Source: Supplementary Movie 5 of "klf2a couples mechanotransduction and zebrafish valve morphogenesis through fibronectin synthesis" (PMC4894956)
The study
The authors image the hearts of living zebrafish embryos to follow how endocardial cells, which line the inside of the heart, behave while the valve between atrium and ventricle forms, and test how blood flow and flow-responsive genes affect this.

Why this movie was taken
Much of the other imaging was done on stopped or fixed hearts; this one shows the heart beating. The embryo is Tg(kdrl:EGFP) at 72 hours post fertilization; no mutation or knock-down is mentioned. EGFP (shown in white) marks the endocardial cells; muscle and cardiac jelly are not labelled. Fast confocal series (35 frames per second, 3 s per plane, planes 2 µm apart) were synchronised into one beating volume. Single panel: a three-dimensional view is cut with an oblique slicing tool to show the level of the atrioventricular canal, then one slice is played. The yellow outline, arrow and label are added by the authors. Playback 10 frames per second; no clock. Scale bar 15 µm.

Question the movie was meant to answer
How are endocardial cells arranged at the atrioventricular canal in a beating heart, and how do they move during contraction?

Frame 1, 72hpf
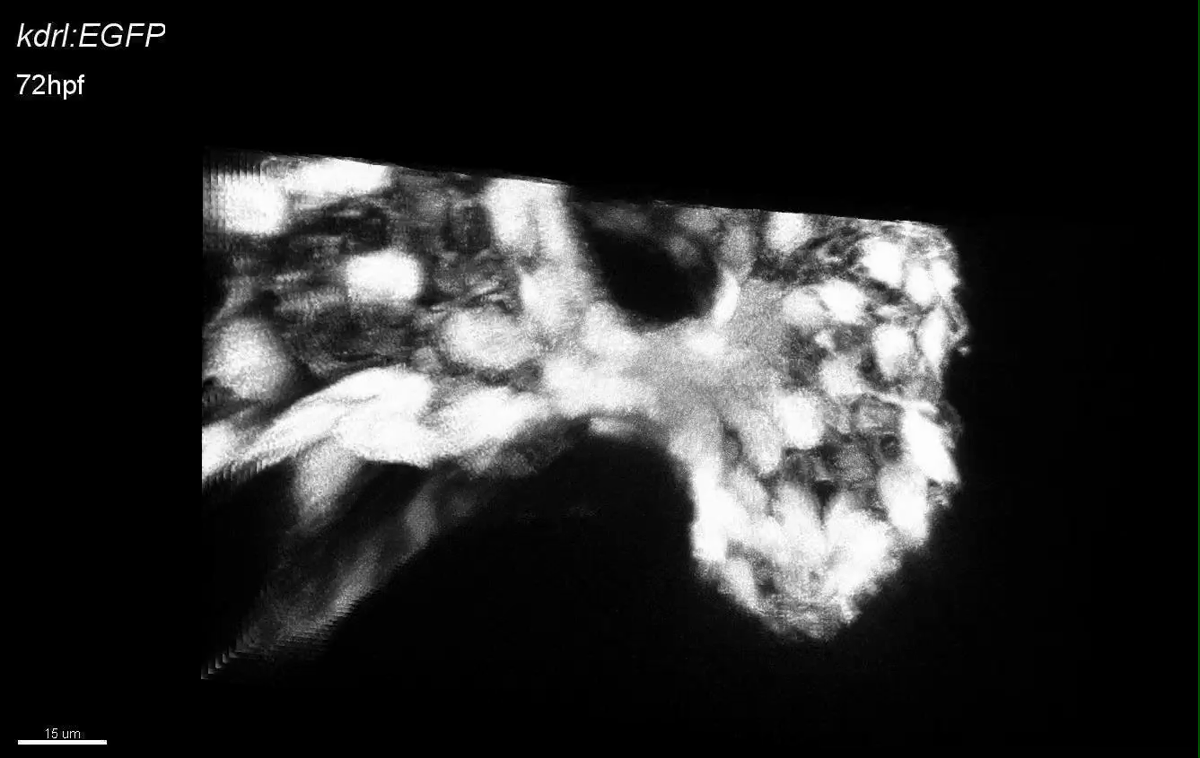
The endocardium is a one-cell-thick sheet lining the heart, and here it forms two chamber linings joined at a narrow waist, the atrioventricular canal. Around it lie cardiac jelly and beating muscle, both unlabelled, so the dark surroundings are not empty. The muscle normally squeezes blood from atrium to ventricle, pulling the lining with it and exposing canal cells to strong, partly reversing flow. Other zebrafish work shows that these cells sense that flow, through genes such as klf2a, gather in the canal, and build leaflets that limit backflow. This movie asks how they are arranged and move in an unmanipulated beating heart, a reference for experiments that disturb flow or its response genes.

At 72 hpf the valve should be under construction, but this outside view does not yet show leaflets or lumen. In both chambers, kdrl:EGFP fills bulging cell bodies, probably around nuclei, separated by dimmer, thinly spread cytoplasm. At the waist the signal is more continuous and cells are hard to separate, consistent with close packing, although overlap in depth could look similar. The compact, densely studded lobe is probably the ventricle and the broader side the atrium. One frame cannot reveal the contraction phase.

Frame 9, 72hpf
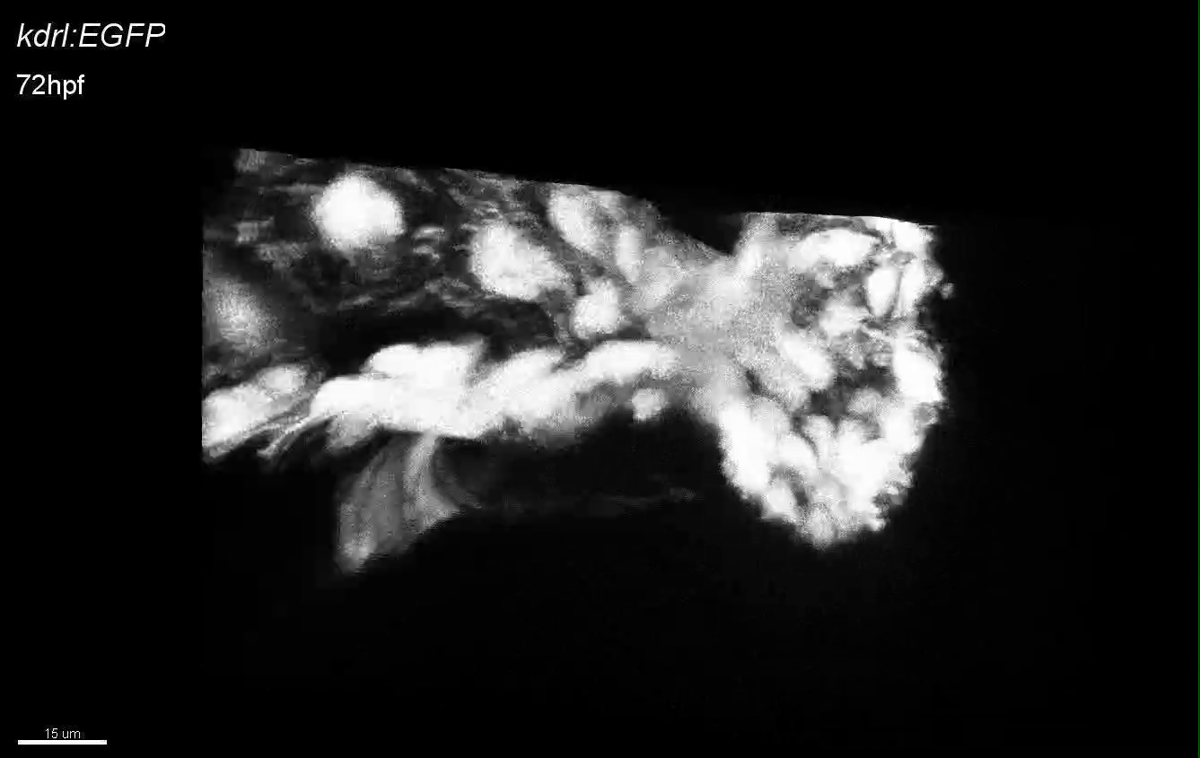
The smaller lobe is contracting while the opposite chamber's lining stretches, which supports the earlier reading of ventricle and atrium and suggests ventricular systole with atrial filling. Unlabelled muscle probably drives this, with the endocardium carried along. The ventricular free end draws about 15 µm toward the canal, quickly at first and then more slowly, and its cell bodies crowd as the dim gaps between them shrink. They remain recognisable, so the sheet folds and compacts; cell migration would be far too slow.

The canal lining shifts toward the ventricle, and the atrial cells behind it are drawn out: two neighbouring cell bodies move apart by roughly a third, with thin cytoplasm between them. The ventricle probably pulls on the canal as it shortens, helping the atrium expand. Some displacement may be rotation in depth. Canal cells stay continuous and hard to separate throughout, but leaflets and lumen are still hidden, so valve closure cannot be judged.

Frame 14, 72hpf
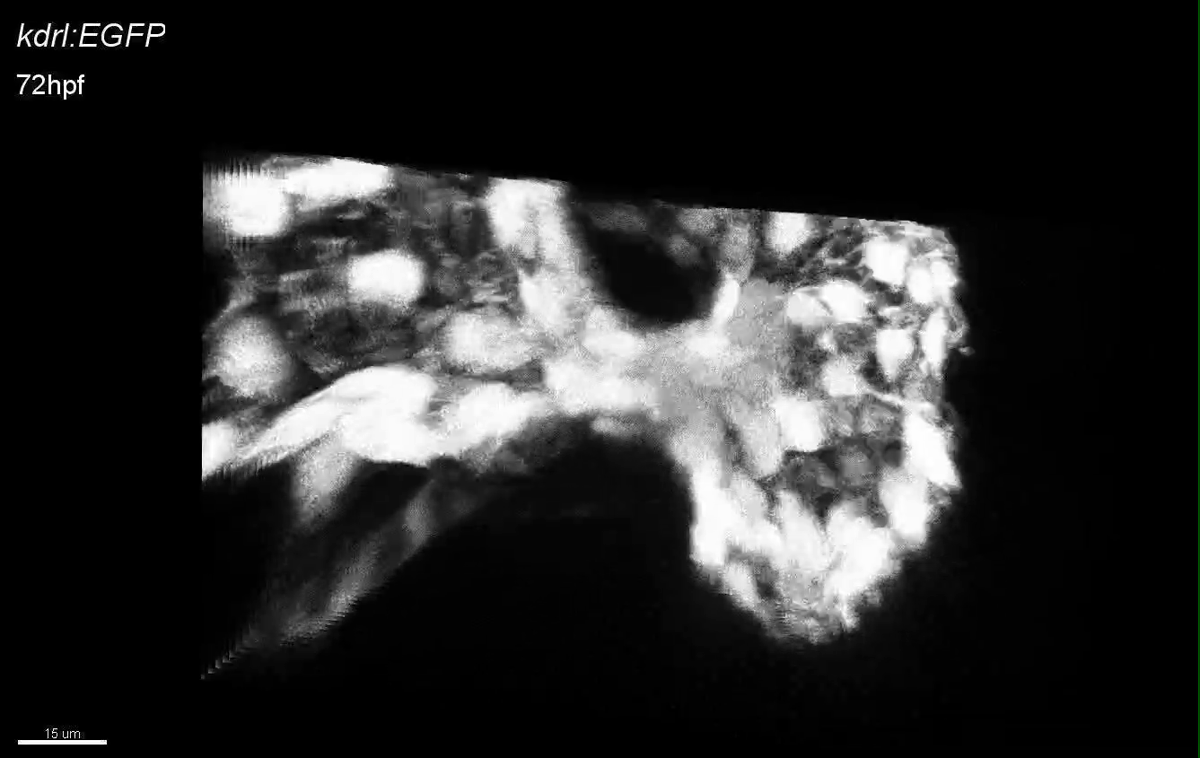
The heart has passed from ventricular systole to filling: the ventricle relaxes and the atrium contracts, supporting the chamber assignments. As the ventricle begins to lengthen, a narrow dark cleft opens between the opposing canal linings, probably the lumen the earlier notes could not see, though blood is unlabelled. Atrial cells then move in and crowd; by the end, two neighbouring cell bodies sit roughly a quarter closer. Most ventricular expansion follows: its free end moves about 16 µm away from the canal, then nearly stops, while gaps between its cells widen.

The canal is carried back toward the atrium, and its cleft narrows until the linings nearly touch while the ventricle is still expanded. Atrial emptying and canal muscle tightening probably bring them together before ventricular contraction, as contraction in zebrafish normally spreads from atrium through canal to ventricle. Overlap in depth could also hide a remaining opening, and no separate leaflet is distinguishable.

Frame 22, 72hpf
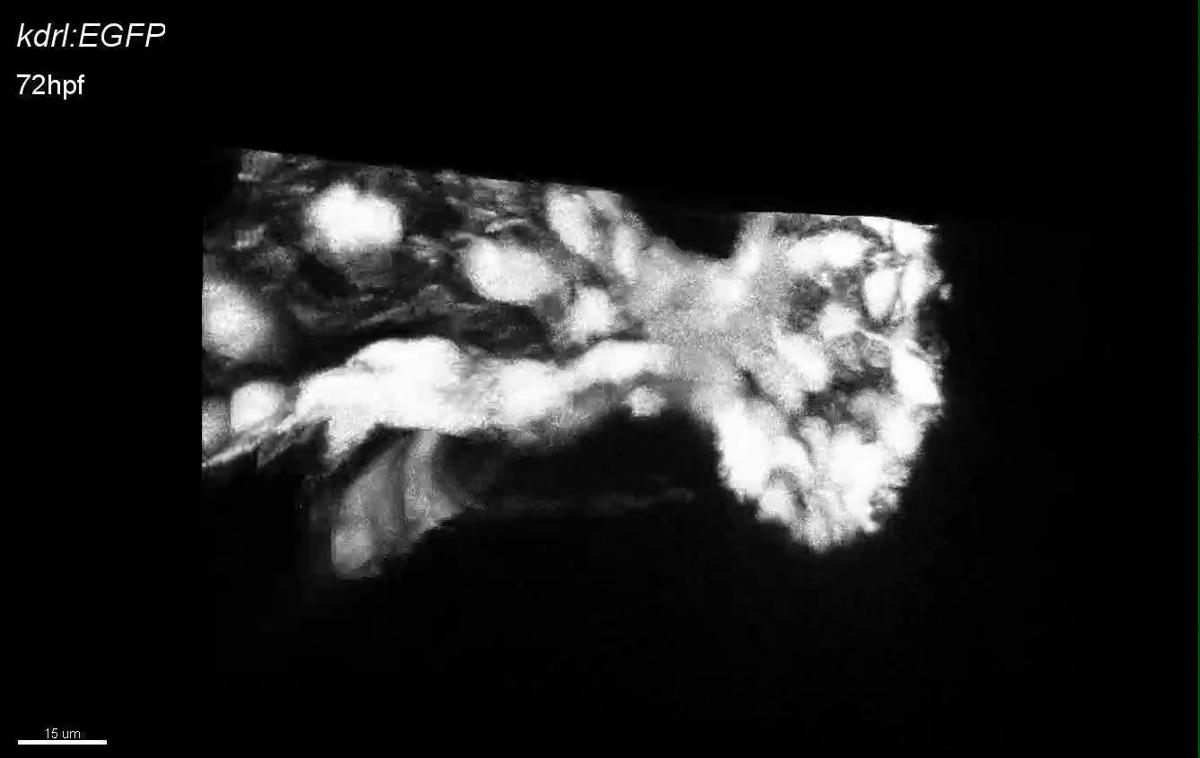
The heart re-enters ventricular systole with atrial filling. The ventricular free end draws about 15 µm toward the canal, with roughly two-thirds of that in the first half, and its cell bodies crowd together. The atrium lags: its two neighbouring cell bodies separate by about a third, a little over half of it after ventricular shortening has slowed. That suggests incoming blood and atrial muscle relaxation add to the ventricle's pull, although flow is not visible.

The canal deforms unevenly. Lining on its atrial side slides about 10 µm toward the ventricle, while a bright cell at the ventricular edge of the groove between the chambers moves little, so the groove narrows. Canal cells stay a dense, continuous mass, and no cleft reopens between the linings. This fits a canal held shut against backflow, but overlapping layers could hide a gap, and individual leaflets remain unresolved. The contraction closely resembles the first one, yet its frames are not exact copies, so this is probably a separate beat and not one beat looped.

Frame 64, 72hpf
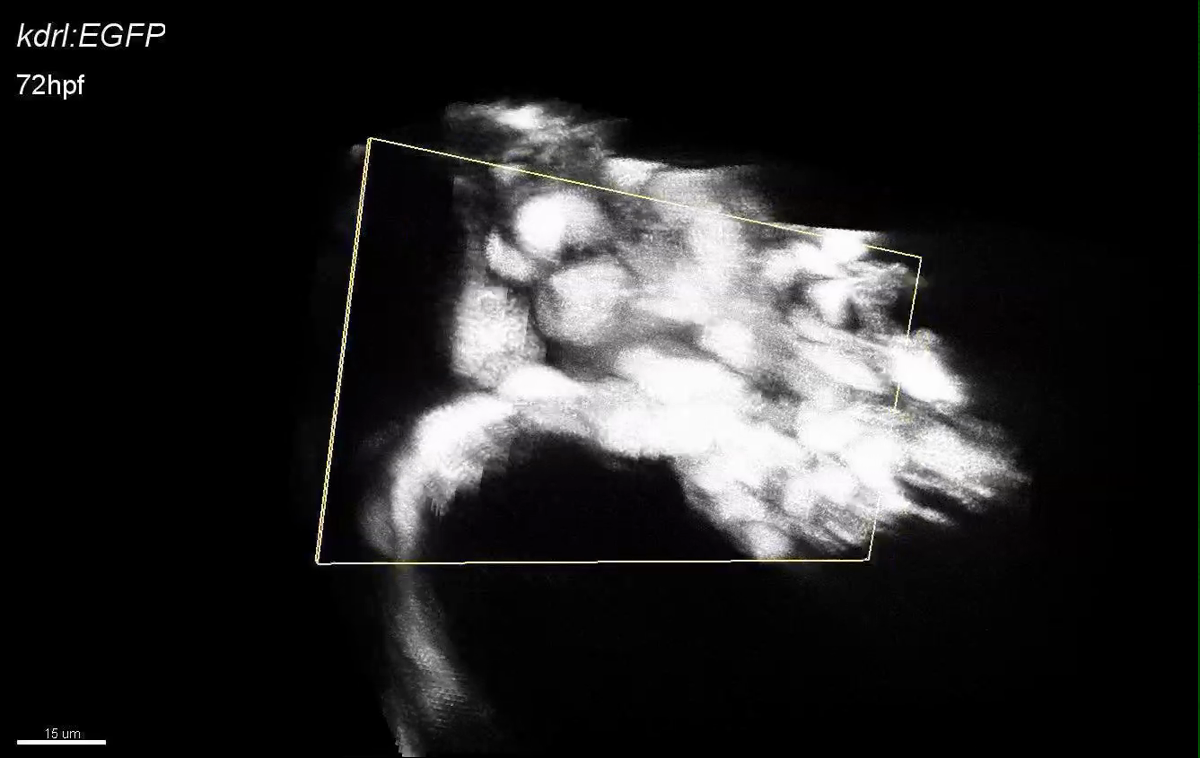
The ventricle fills, empties and fills again, then starts another contraction and appears to be held partway through it while the view is turned. Its free end moves about 15 µm away from the canal, back toward it and out again, and has drawn back about 12 µm when motion stops. By then the atrium has begun to refill: two neighbouring cell bodies sit about 22 µm apart, against about 20 µm when crowded and 26 µm when stretched. A cleft between the canal linings reopens as each filling begins and closes again before the ventricle contracts. The cells keep their neighbours throughout, and successive beats look alike without being exact copies, which suggests elastic deformation driven by muscle and not rearrangement.

The later crowding and overlap of atrial cells come from rotation, not atrial contraction. From this angle, large rounded cell bodies lie close together at the atrial approach to the canal, and a continuous endocardial sheet curves from the atrium through the waist toward the ventricle. The faint flap below joins that sheet as an arc, so it is probably more of the atrial lining running in depth. The authors' outlined plane passes through the canal, but overlapping cells hide lumen and leaflets in the turned view.

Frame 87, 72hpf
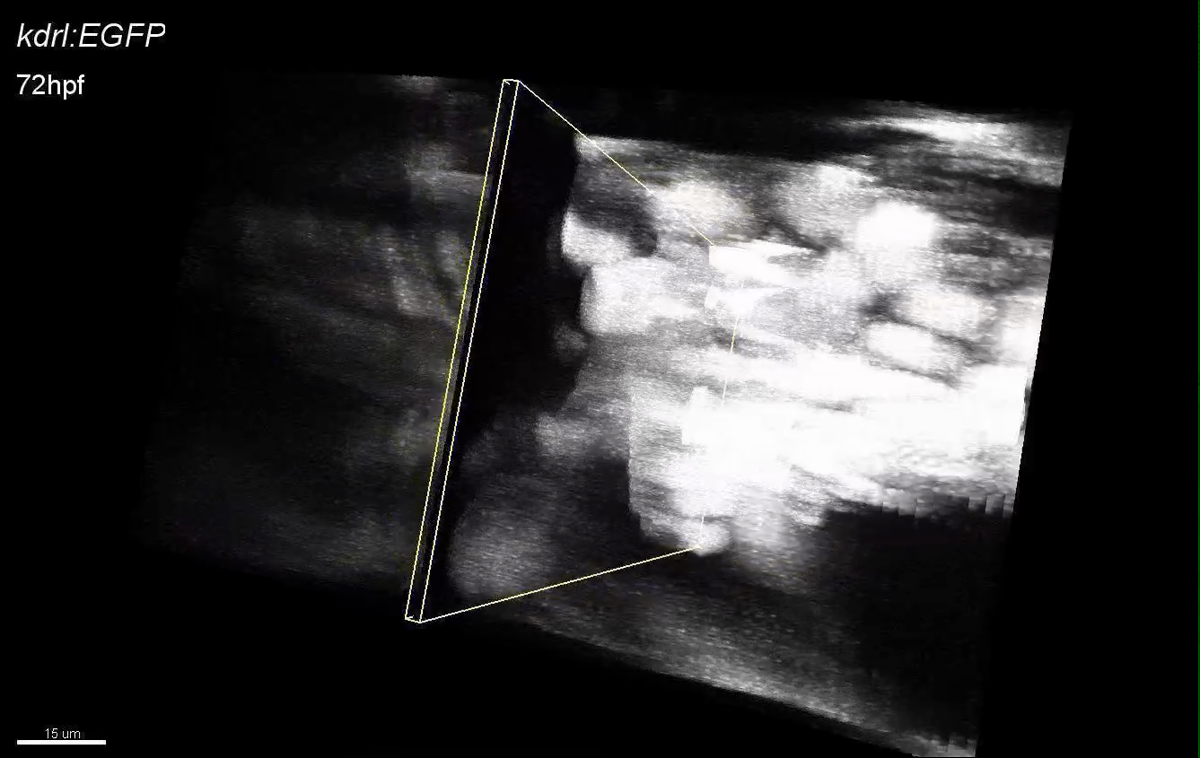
The heart appears still held partway through ventricular contraction. Cell bodies keep their size while near and far ones shift by different amounts, as expected from a turning view rather than a beat or migration.

The turn shows that the endocardium at the atrial approach to the canal is spread through depth. One bright, rounded body separates into two, a brighter and a dimmer one, that move steadily apart, so they had been lying one behind the other. This qualifies my last note: some of the close packing there was overlap. The remaining rounded bodies bulge from the sheet's edge, joined by dimmer cytoplasm. The thin flap below widens into a broad, faint sheet, supporting the reading that it is lining running in depth, probably atrial.

The canal cells remain a continuous mass, but blur along the depth axis now stretches them into streaks, so this angle cannot show whether they form one layer or several, or whether the lumen is open.

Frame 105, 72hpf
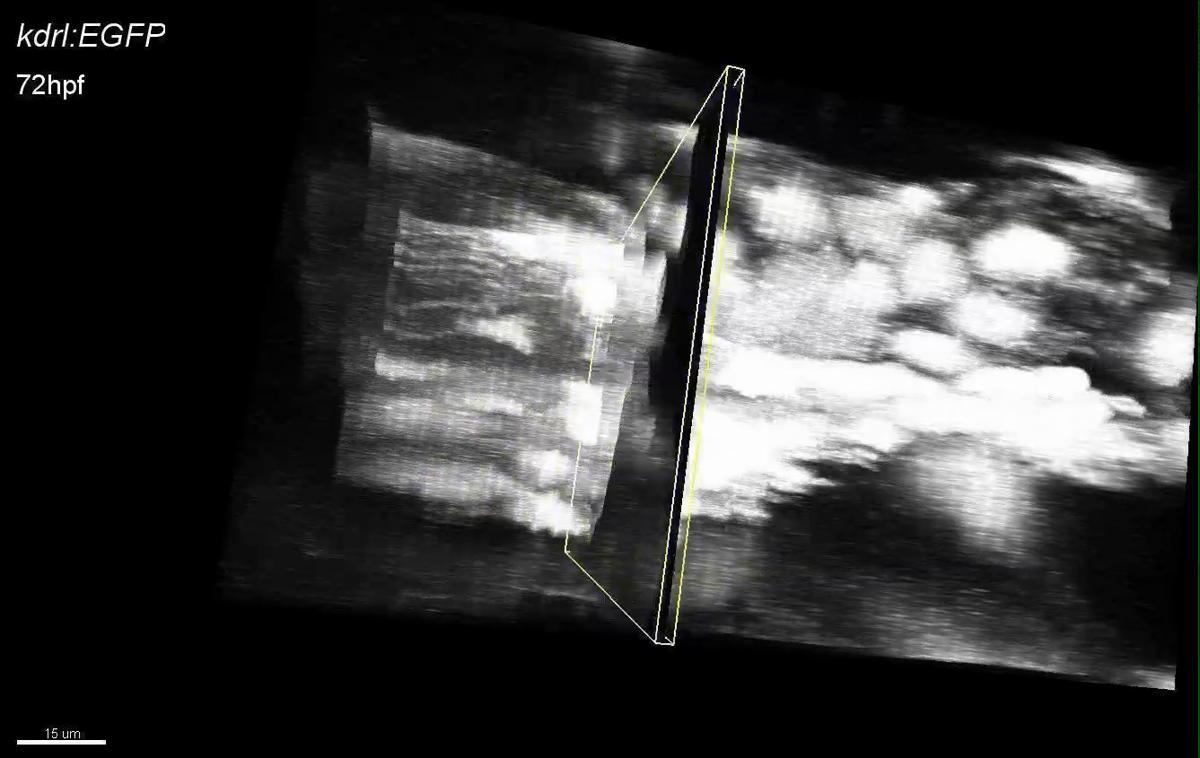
The heart still shows no beat: the endocardial cells keep their shapes while near and far ones slide past each other, so it is probably held in the same phase while the view turns. No contraction or migration can be read here.

The new angle resolves more single cells in the lining beside the canal. A dimmer rounded body emerges from behind a bright one until the two are about 15 µm apart, and dark gaps widen around their neighbours. The lining therefore carries separate bulging cell bodies at different depths, and more of its apparent crowding was overlap.

The brightest endocardium instead stays joined as a long band ending in rounded tips, with a broad, dimmer body emerging beneath it. It probably includes the densely packed canal lining, but saturation and depth blur could merge separate cells. The authors' plane swings through edge-on and begins to open from its other side, where signal meets it as several bright patches with gaps between. Lumen and leaflets still cannot be identified.

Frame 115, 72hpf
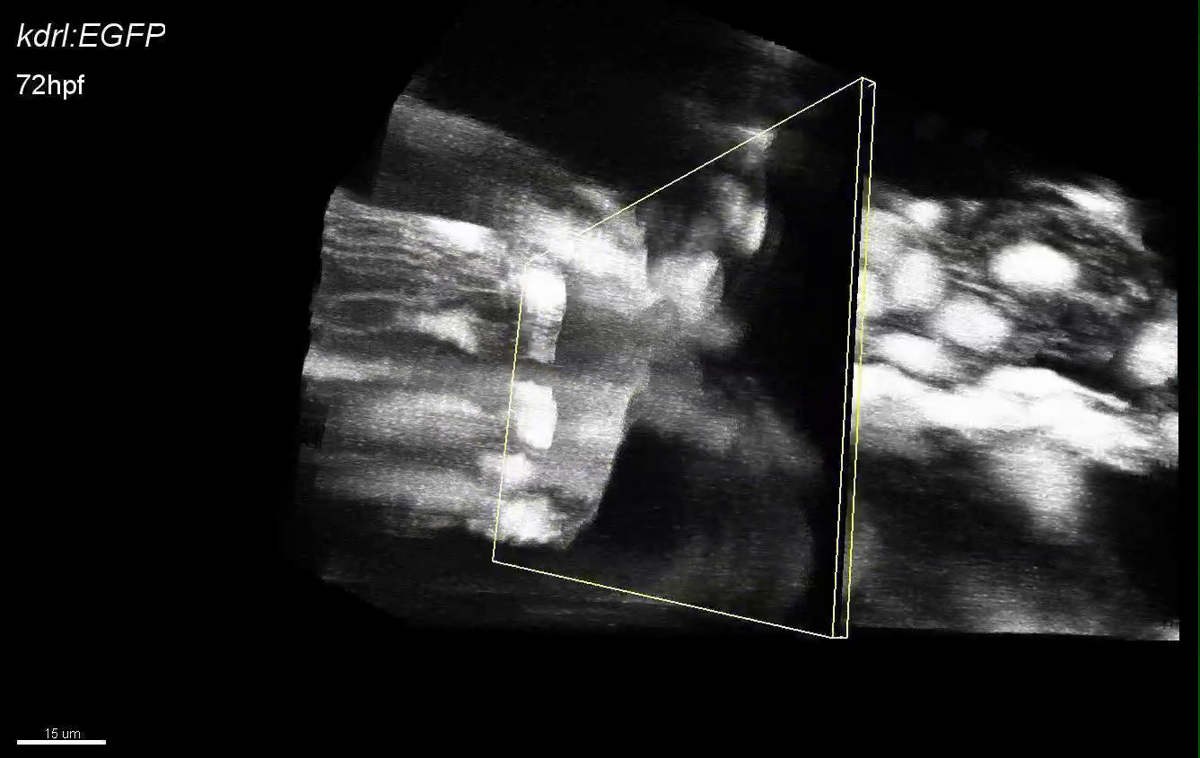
The heart still appears held in one phase: individual cell bodies keep their size while near and far ones shift apart, so this interval shows structure, not contraction. As the authors' plane turns toward us, it begins to show the endocardium near the canal in section. A row of compact, bright cell bodies lies along one side, linked by dimmer signal that ends at a sharp border with a dark space. Two or more rounded bodies widen from slivers beyond it, as cells lying in or near the plane would.

A faint curved sheet also appears, partly enclosing the dark space. This is probably a second stretch of lining, but with blood and cardiac jelly both unlabelled, the space could be lumen or jelly. The bright band from my last note shortens because the plane covers it, not because cells retract. The section is still too oblique to count layers or identify leaflets.

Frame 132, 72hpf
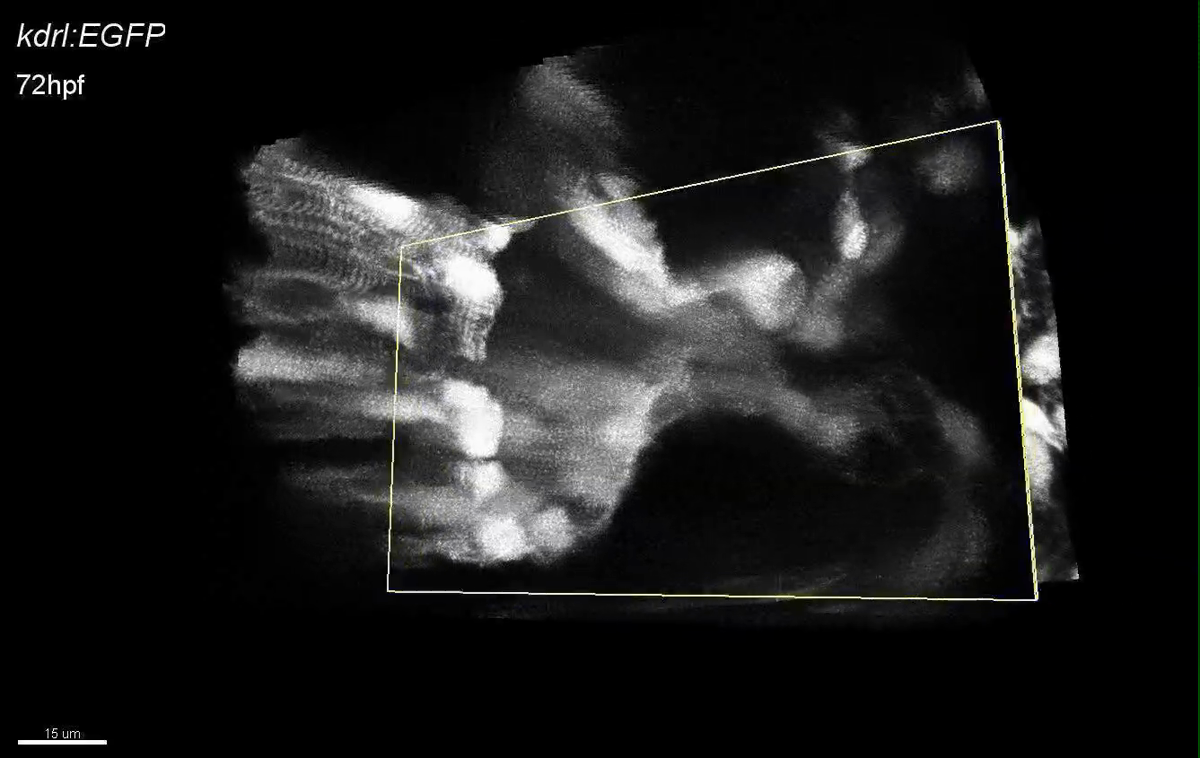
The heart still appears held partway through ventricular contraction, so this interval shows how the lining is arranged, not movement. As the section turns toward us, the endocardium beside the canal resolves into an hourglass: arms of lining from either side converge on a narrow waist, probably the canal itself. A large rounded cell body bulges at one edge of the waist, and on one side a thin, fainter arm leads away toward a curved sheet, consistent with a stretched chamber lining.

The waist shows continuous, fairly dim signal without a clear cleft. That fits opposing canal linings pressed together, as expected of a canal closed while the ventricle contracts, although blur could hide a slit. Because the sharp-bordered dark space sits in the notch beside the waist, it now looks more like jelly and muscle between the chambers than lumen, but this remains a guess.

At the opposite end, bright cell bodies separate further and one cluster resolves into two, supporting a row of individual cells. Leaflets are still not distinct.

